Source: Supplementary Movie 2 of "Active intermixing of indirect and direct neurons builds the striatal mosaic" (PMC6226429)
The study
The striatum contains two classes of projection neurons, direct (dSPN) and indirect (iSPN) pathway neurons. The authors ask how each class is specified and positioned in the mouse embryo, using fixed tissue, live slices and conditional mutants of the transcription factor Ebf1.

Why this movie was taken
It is a control recording, an example of those used for comparison with Ebf1 mutant slices. It shows an acute coronal brain slice from an embryonic day 15.5 Drd2-EGFP mouse, imaged within the striatum by two-photon microscopy. There is one greyscale panel; the bright signal is EGFP, which labels iSPN. dSPN are not labelled. Each frame is a flattened stack of 100 planes 1 µm apart, so cells at different depths overlap. Stacks were taken every 6 min; the recording is described as 240 min, but this file has 36 frames, so its exact span is unsure. No clock, scale bar or orientation is marked.

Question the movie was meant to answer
Do the EGFP-labelled cells change position or shape during the recording, and if so, in what directions and in what manner?

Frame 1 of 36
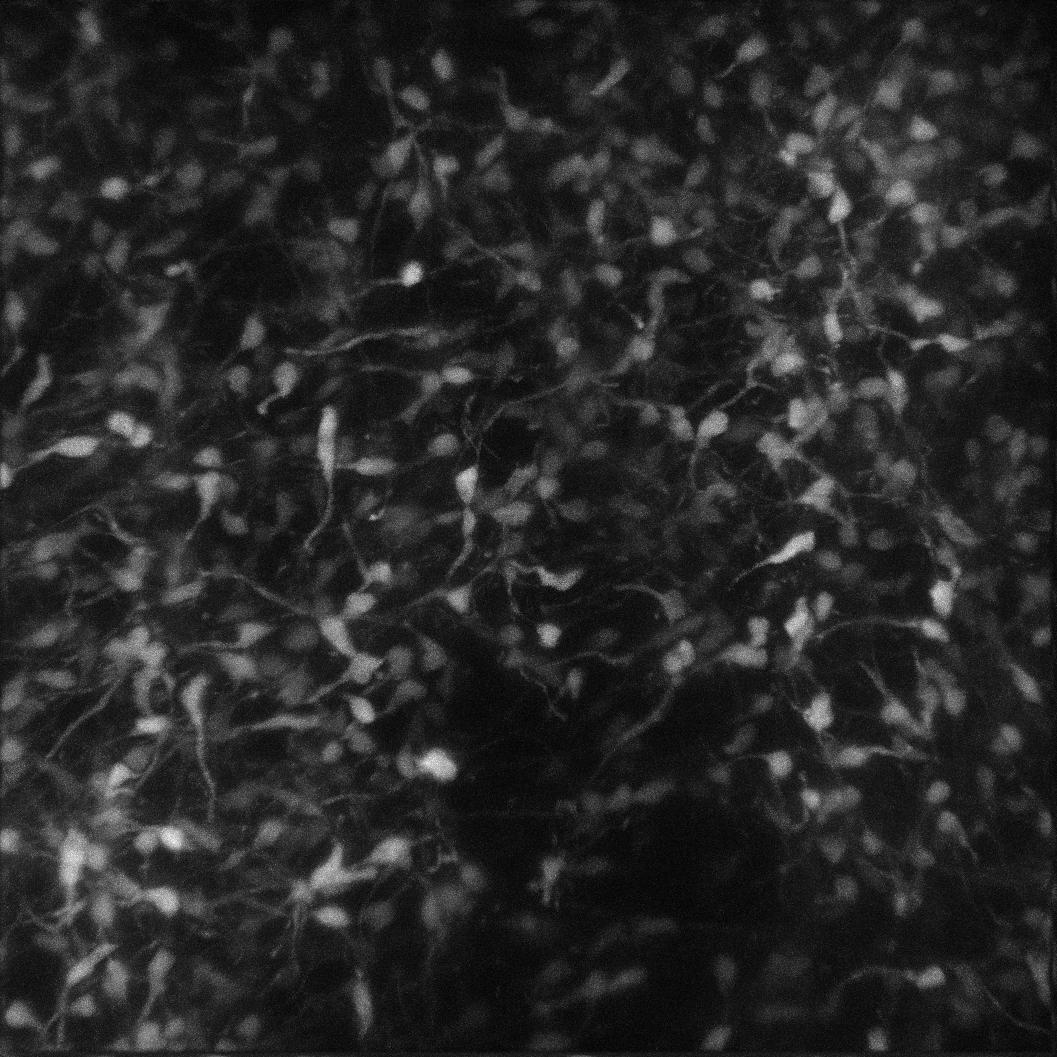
The embryonic striatum is assembling from two neuron classes that must end up intermingled. Projection neurons are known to be born in the germinal zone of the lateral ganglionic eminence and to move out into the striatal mantle, where dSPN and iSPN mix. Here only iSPN report themselves, through EGFP driven by Drd2 regulatory sequence; the gaps between them may hold dSPN, other cells, or axon bundles. A migrating neuron typically extends a leading process that explores and grips its surroundings, then pulls nucleus and soma forward in steps using microtubules and actomyosin. The recording asks whether iSPN already inside the striatum still do this, and whether they share a direction.

At the start, iSPN are densely scattered and many have the shape of migrating neurons: a tapered or spindle soma drawn into one long process, sometimes forked. These processes point in many directions, even between neighbours, so the population shows no single common axis, unlike a stream leaving the germinal zone. Other iSPN look rounded without a clear process, perhaps paused, or extended along the flattened depth. A large territory holds few iSPN; its cause is unclear. Polarity suggests motility, but one frame cannot show it.

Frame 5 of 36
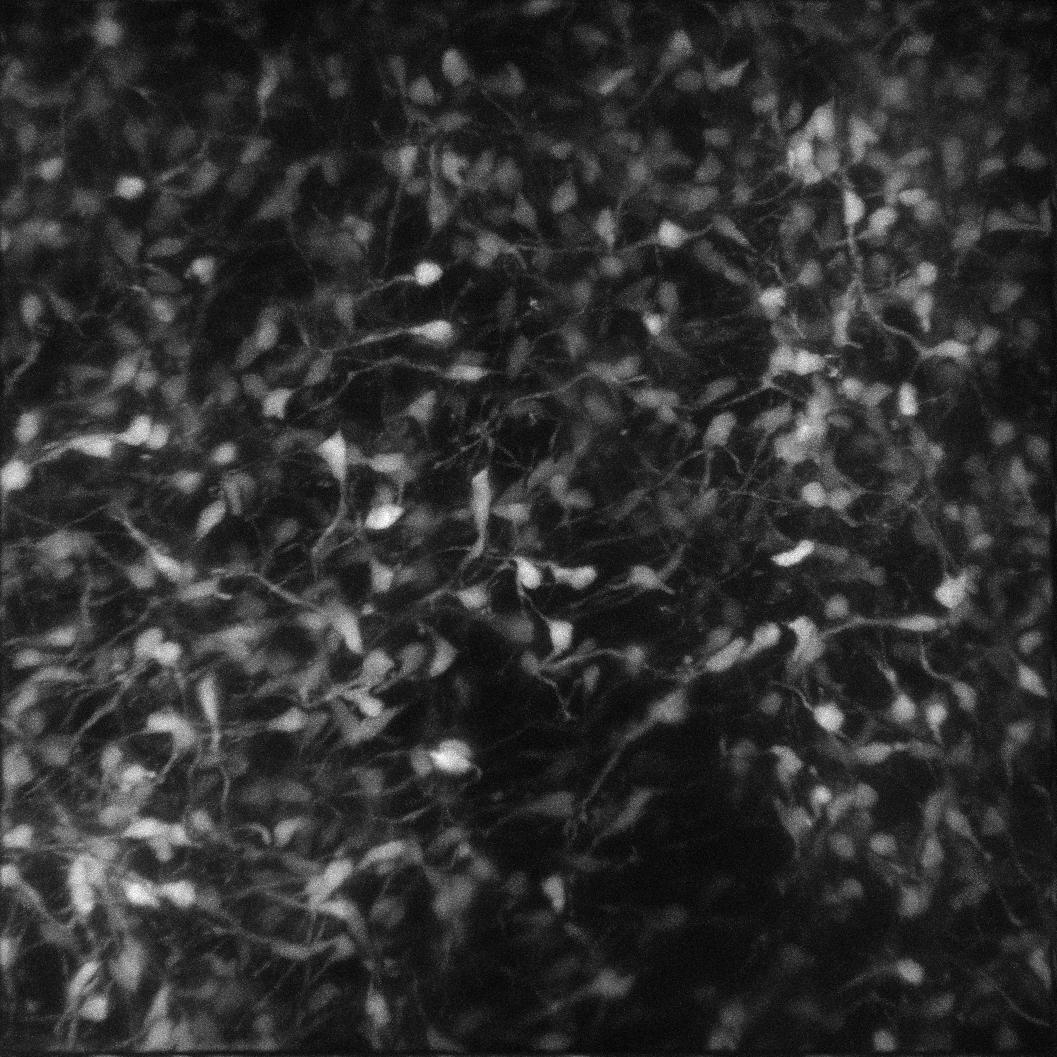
Some iSPN are now shown to be motile, and neighbours do so independently. The whole slice drifts sideways together, so only movement beyond that shared shift counts. In the left part of the field, a long-processed iSPN shortens and its soma slides into its process. Further right, another draws its soma toward its process as that process shrinks to a stub, in a different direction. At the border of the iSPN-poor territory, a third pushes its process deeper in and its soma appears to follow. These moves cover roughly a soma length or less over about 24 minutes, fitting soma translocation, probably with actomyosin pushing and microtubules pulling the nucleus.

Other iSPN keep their long processes and barely move, so polarity does not mean constant travel. One bright soma appears within one interval where only a thin process with a bright tip had shown. That is too abrupt for new EGFP synthesis; the soma probably entered the imaged depth. No common direction emerges.

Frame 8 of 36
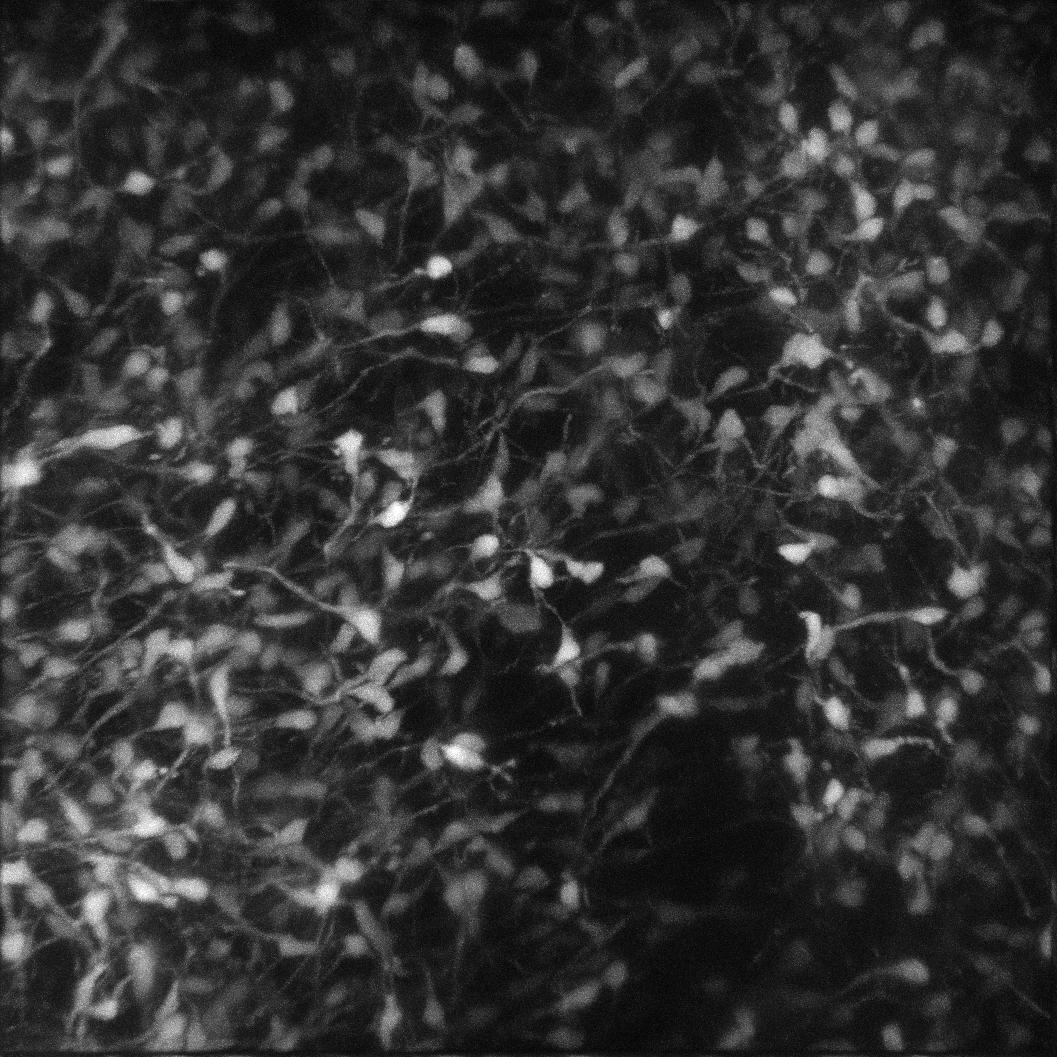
The iSPN now show stop-and-go movement. Near the middle of the field, a neuron with an elongated soma and a process pointing away from the crowded upper striatum shifts its soma along that process by more than a soma length in one 6-min interval. It then sits rounded at the new site for the next two intervals, beyond what drift explains. That fast step then pause is what nucleokinesis predicts, with the nucleus moving in jumps, although overlapping cells leave some doubt about identity.

Leading processes behave separately from somata. A bright iSPN beside the sparse territory puts out a short process with a branched tip while its soma stays put, probably sampling for a new direction. Another stationary iSPN loses most of its visible process, by retraction or by leaving the imaged depth. The neuron that had pushed into the iSPN-poor territory keeps its long process but has stalled. Other long-processed iSPN merely drift with the slice, and still no shared heading appears.

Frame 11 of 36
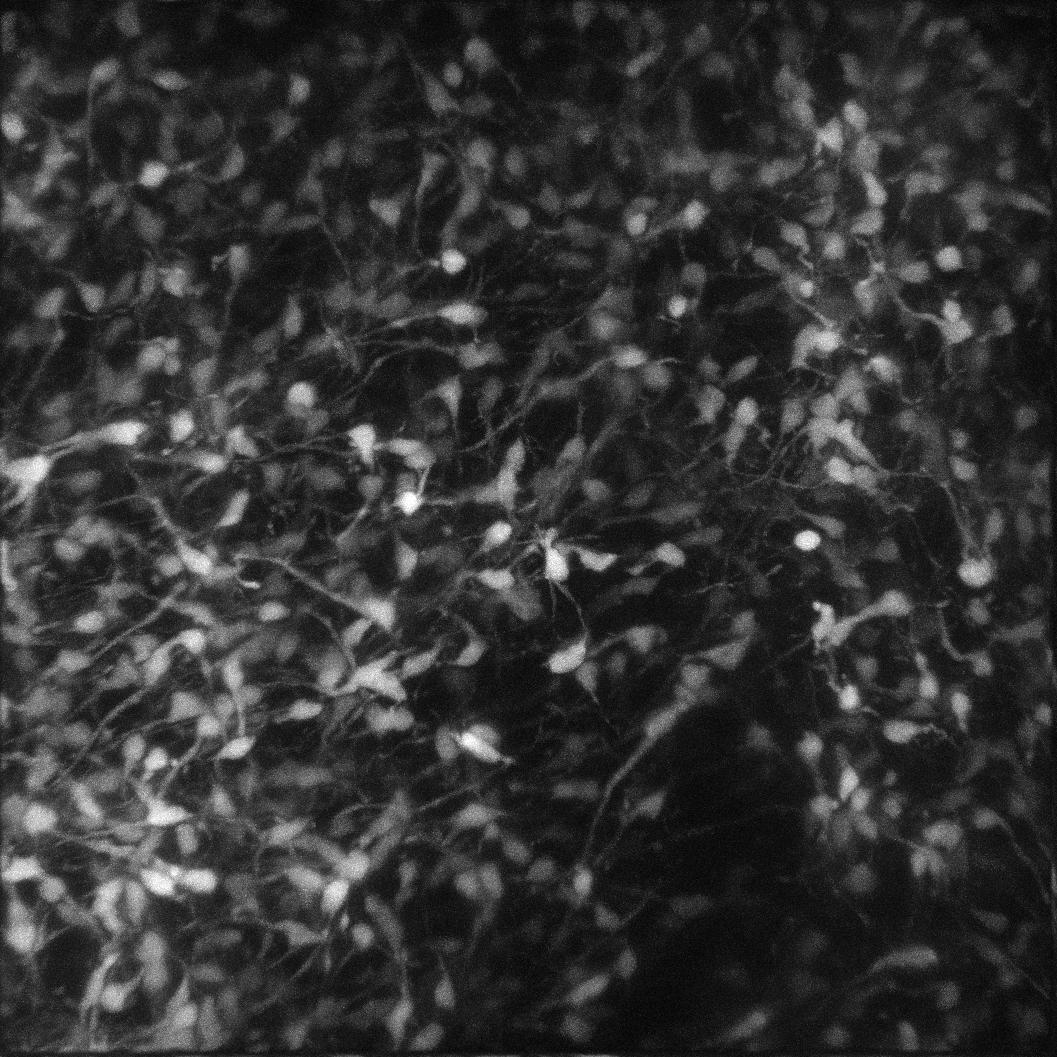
Pausing iSPN can restart, so a stall is a phase of migration here, not necessarily arrest. The neuron that had stalled at the edge of the iSPN-poor territory holds its soma for two intervals, then in the last one its cell body stretches into the leading process, which thickens near the soma. Across that territory, another iSPN behaves alike: its soma waits, then jumps toward its process by about a soma length while the process shortens, well beyond slice drift. A held process followed by abrupt soma entry fits nucleokinesis, probably with force building before the nucleus is released.

Protrusion does not always lead to travel. The bright iSPN with the branched tip withdraws most of that branch without advancing, which fits exploratory sampling. Another iSPN, previously angular with a short process, rounds up in place, perhaps entering a pause. Many long-processed neighbours again only drift.

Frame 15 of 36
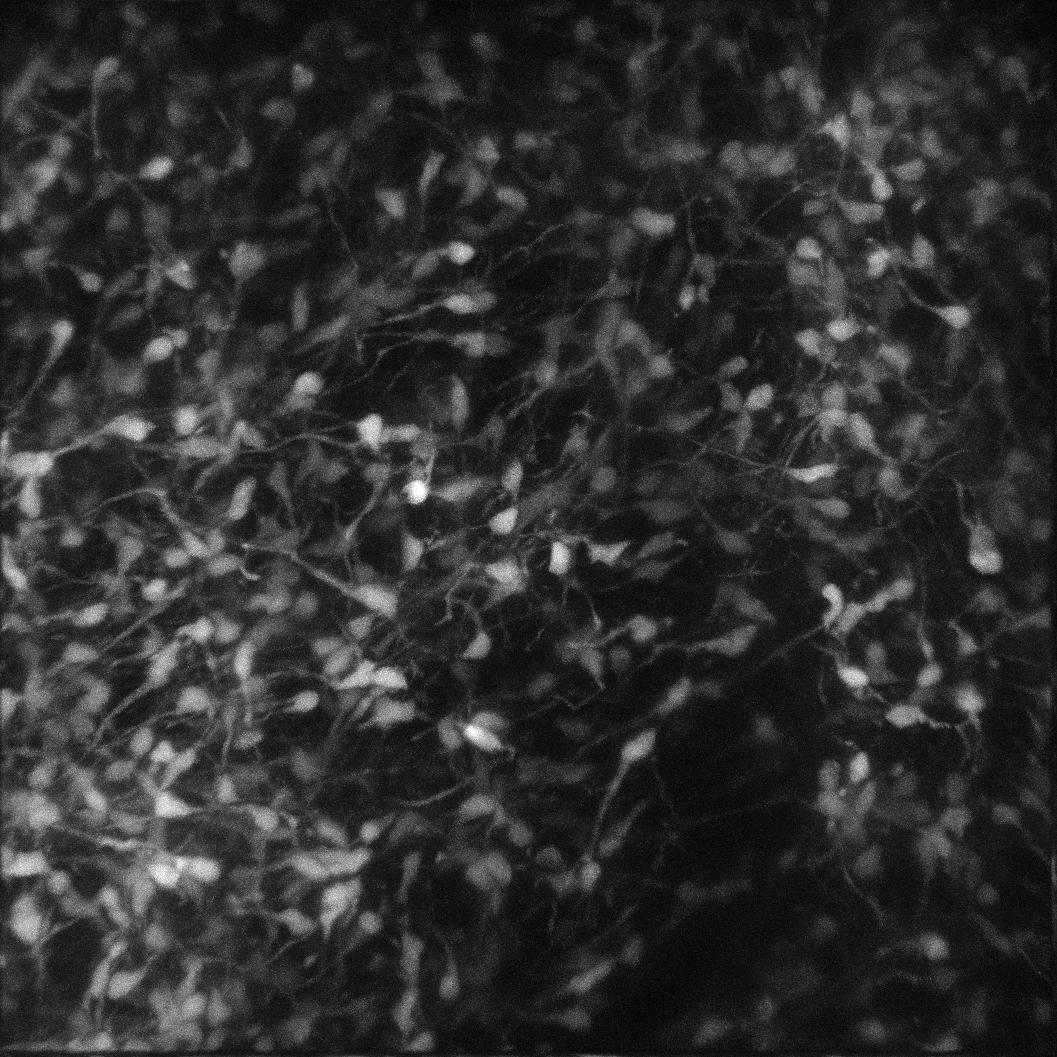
The iSPN at the edge of the sparse territory goes on from its earlier stretch to complete a soma step. Its cell body moves about one and a half soma lengths along the leading process, against the slice drift, becoming compact by the third interval and then holding. The process tip barely shifts, so the segment ahead of the soma shortens. This fits an anchored process into which the nucleus is moved, probably with actomyosin contracting behind it, as is known in some migrating interneurons (PMC7490296). A dimmer body now sits where the neuron had been, more likely a second iSPN following it than trailing cytoplasm.

Across that territory, a hook-shaped iSPN arches further but stays put. Another, rounded beneath an upward process, leans toward it, perhaps preparing to step. The long-processed iSPN in the crowded region mostly drift, so motility remains individual and intermittent.

Several bright somata and fine branches vanish together within one interval. The whole field dims by about a tenth and the drift briefly reverses at that same moment, so a shift of the imaged position or depth explains this better than simultaneous migration, retraction or death.

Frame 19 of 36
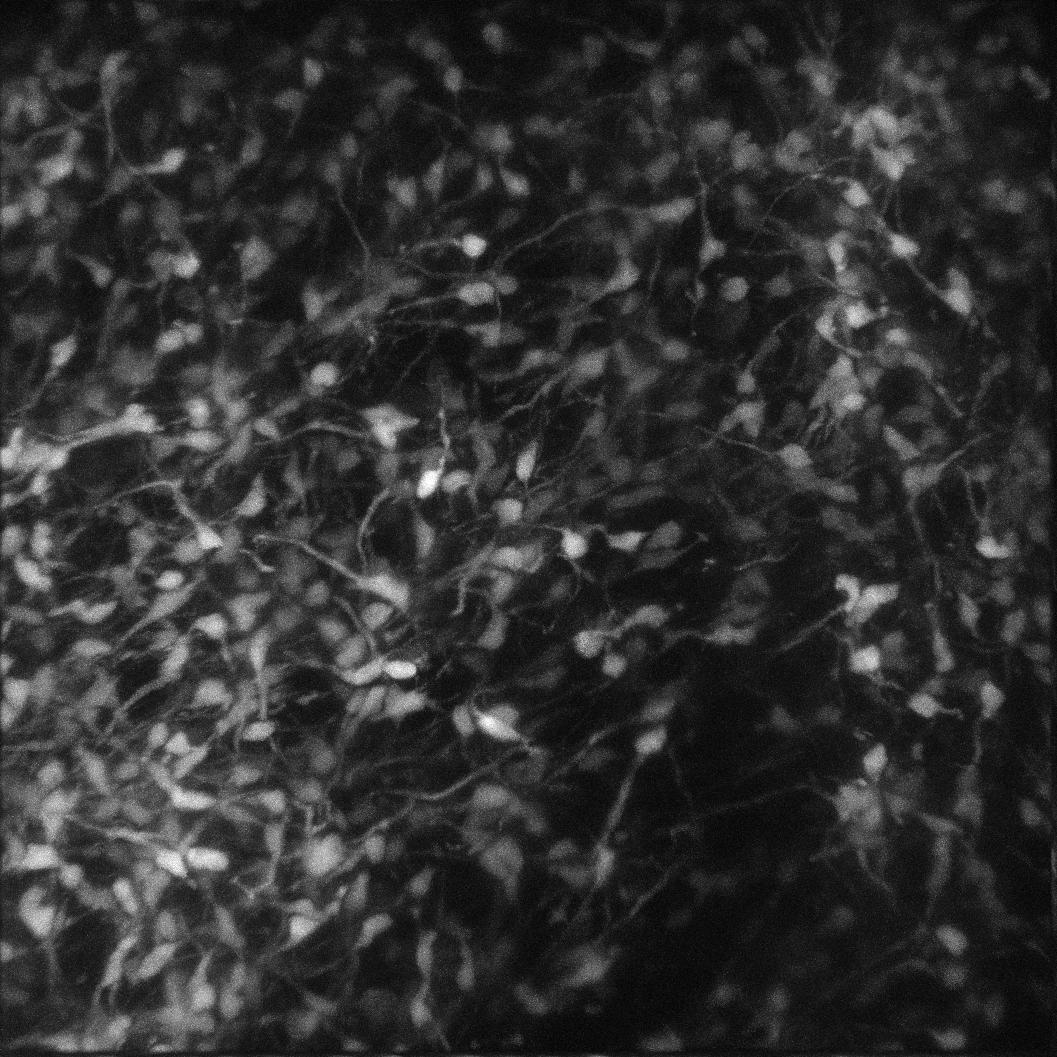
The iSPN keep moving one by one and in conflicting directions, and some now advance by creep rather than a jump. Above the iSPN-poor territory, an iSPN trailed earlier as an elongated soma behind a long process pointing toward the crowded left side. Its cell body slips toward that process over several intervals, about a soma length against the drift, and rounds up. In the crowded lower-left, another iSPN stretches into a downward process and its spindle soma follows, also against the drift. Its process ends in a forked tip, probably testing routes, although overlap makes its earlier identity less sure.

A long process does not by itself move the soma. The bright mid-field iSPN shows more and more of an upward process while its soma only drifts. Much of this is unmasking, since a faint far stretch was already there and an overlapping dim soma moves off it; the tip itself gains perhaps half a soma length.

The iSPN at the sparse edge now pauses, process retained. Across the territory, the iSPN beneath an upward process elongates into it and its soma begins to climb, by roughly half a soma length, while a bright neighbour with a similar process stays compact in place.

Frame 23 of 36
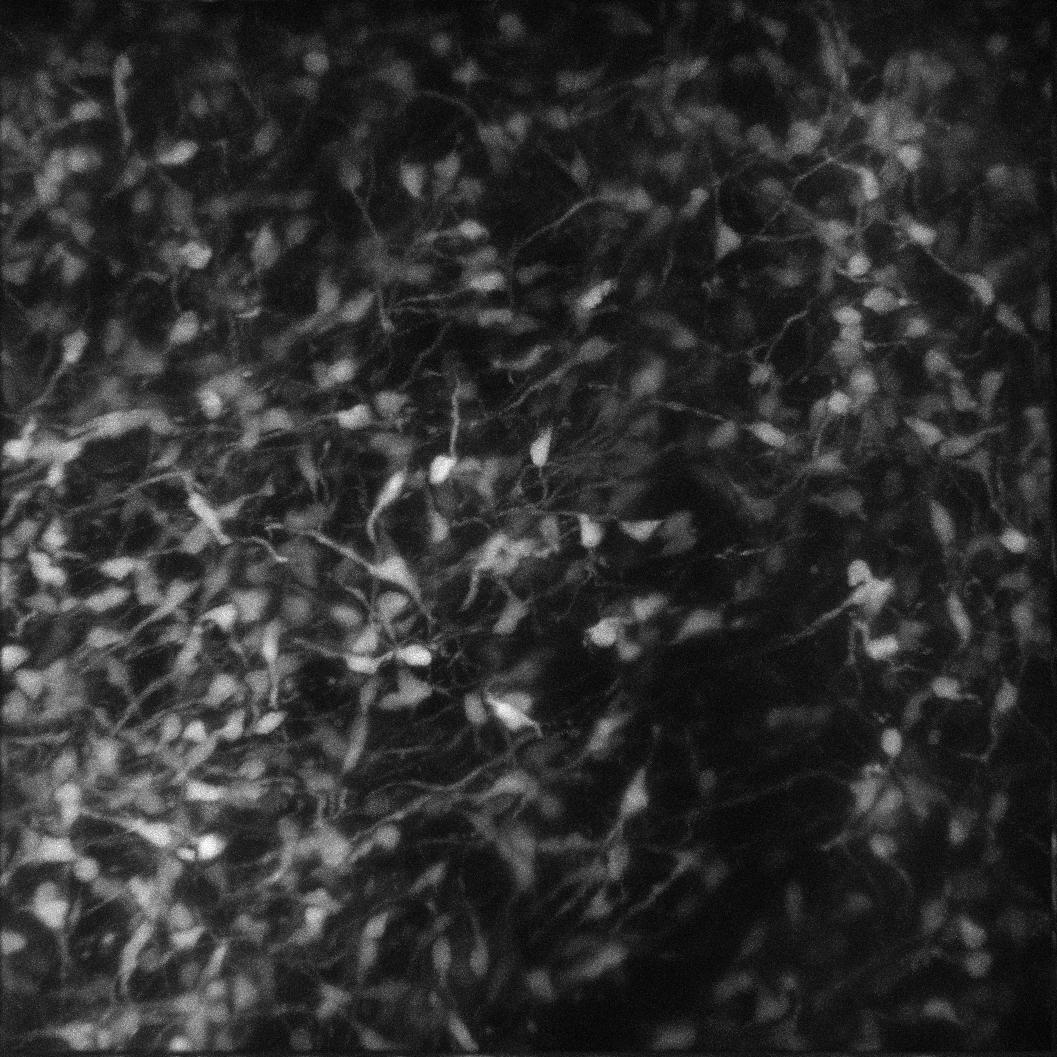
The iSPN switch from waiting to travelling on their own schedules, and neighbours leave the same spot on different routes. In the central striatum, what looked like one angular soma resolves into two iSPN, more likely overlapping cells than a division, since SPN are known to be postmitotic. One sends its cell body down into a curved process, elongating first and then shifting by about two soma lengths, mostly in one 6-min interval, before holding as a spindle. The other moves toward the crowded left side along its own process.

The iSPN at the sparse edge ends its pause: its soma holds, stretches, then advances about two soma lengths down its retained process, against the drift, leaving a thin trailing strand. Nuclear movement along an established process fits both, with the motors still inferred.

The bright mid-field iSPN keeps its lengthened process but only drifts, so extension has not yet led to soma travel. A long-processed neighbour also stays put while a second process becomes clearer at its rear, perhaps giving it an alternative direction.

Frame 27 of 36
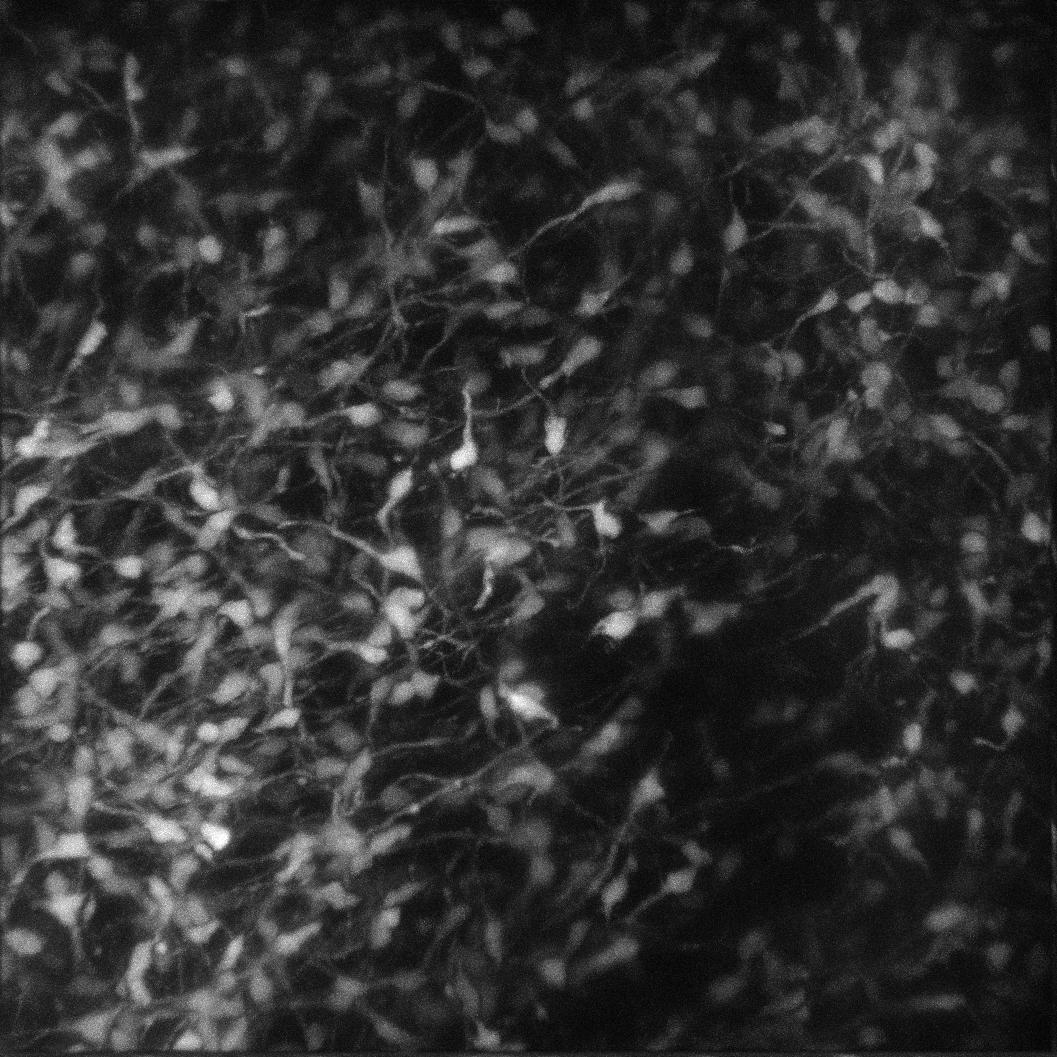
The iSPN keep stepping along individual routes, and close neighbours in the crowded lower-left go opposite ways. One spindle iSPN slides down its process by about a soma length, mostly in the first 6-min interval, toward paired hooked neurites that may be its branched tip, and leaves a thin strand behind; it then largely holds. Beside it, the iSPN seen earlier extending a downward forked process also shifts toward its fork in that first interval, by somewhat less, and stops. So the route it probed became its path, which fits an anchored process guiding nuclear translocation. Above them, a bright compact iSPN waits for one interval, then elongates and shifts upward, against the sideways drift. Its final position overlaps another soma, so identity there is less sure. Fine branches stand out where it had been, perhaps its trailing neurites or another cell's.

The bright mid-field iSPN still mostly drifts, although its soma now tapers into a thicker process, perhaps before a step. The sparse-edge iSPN is pausing again. Across the territory, an iSPN with a long process reaching into the sparse region thickens at the base of that process and bends into an arch in the last interval, as if its soma were about to enter, though an overlapping neighbour blurs the outline.

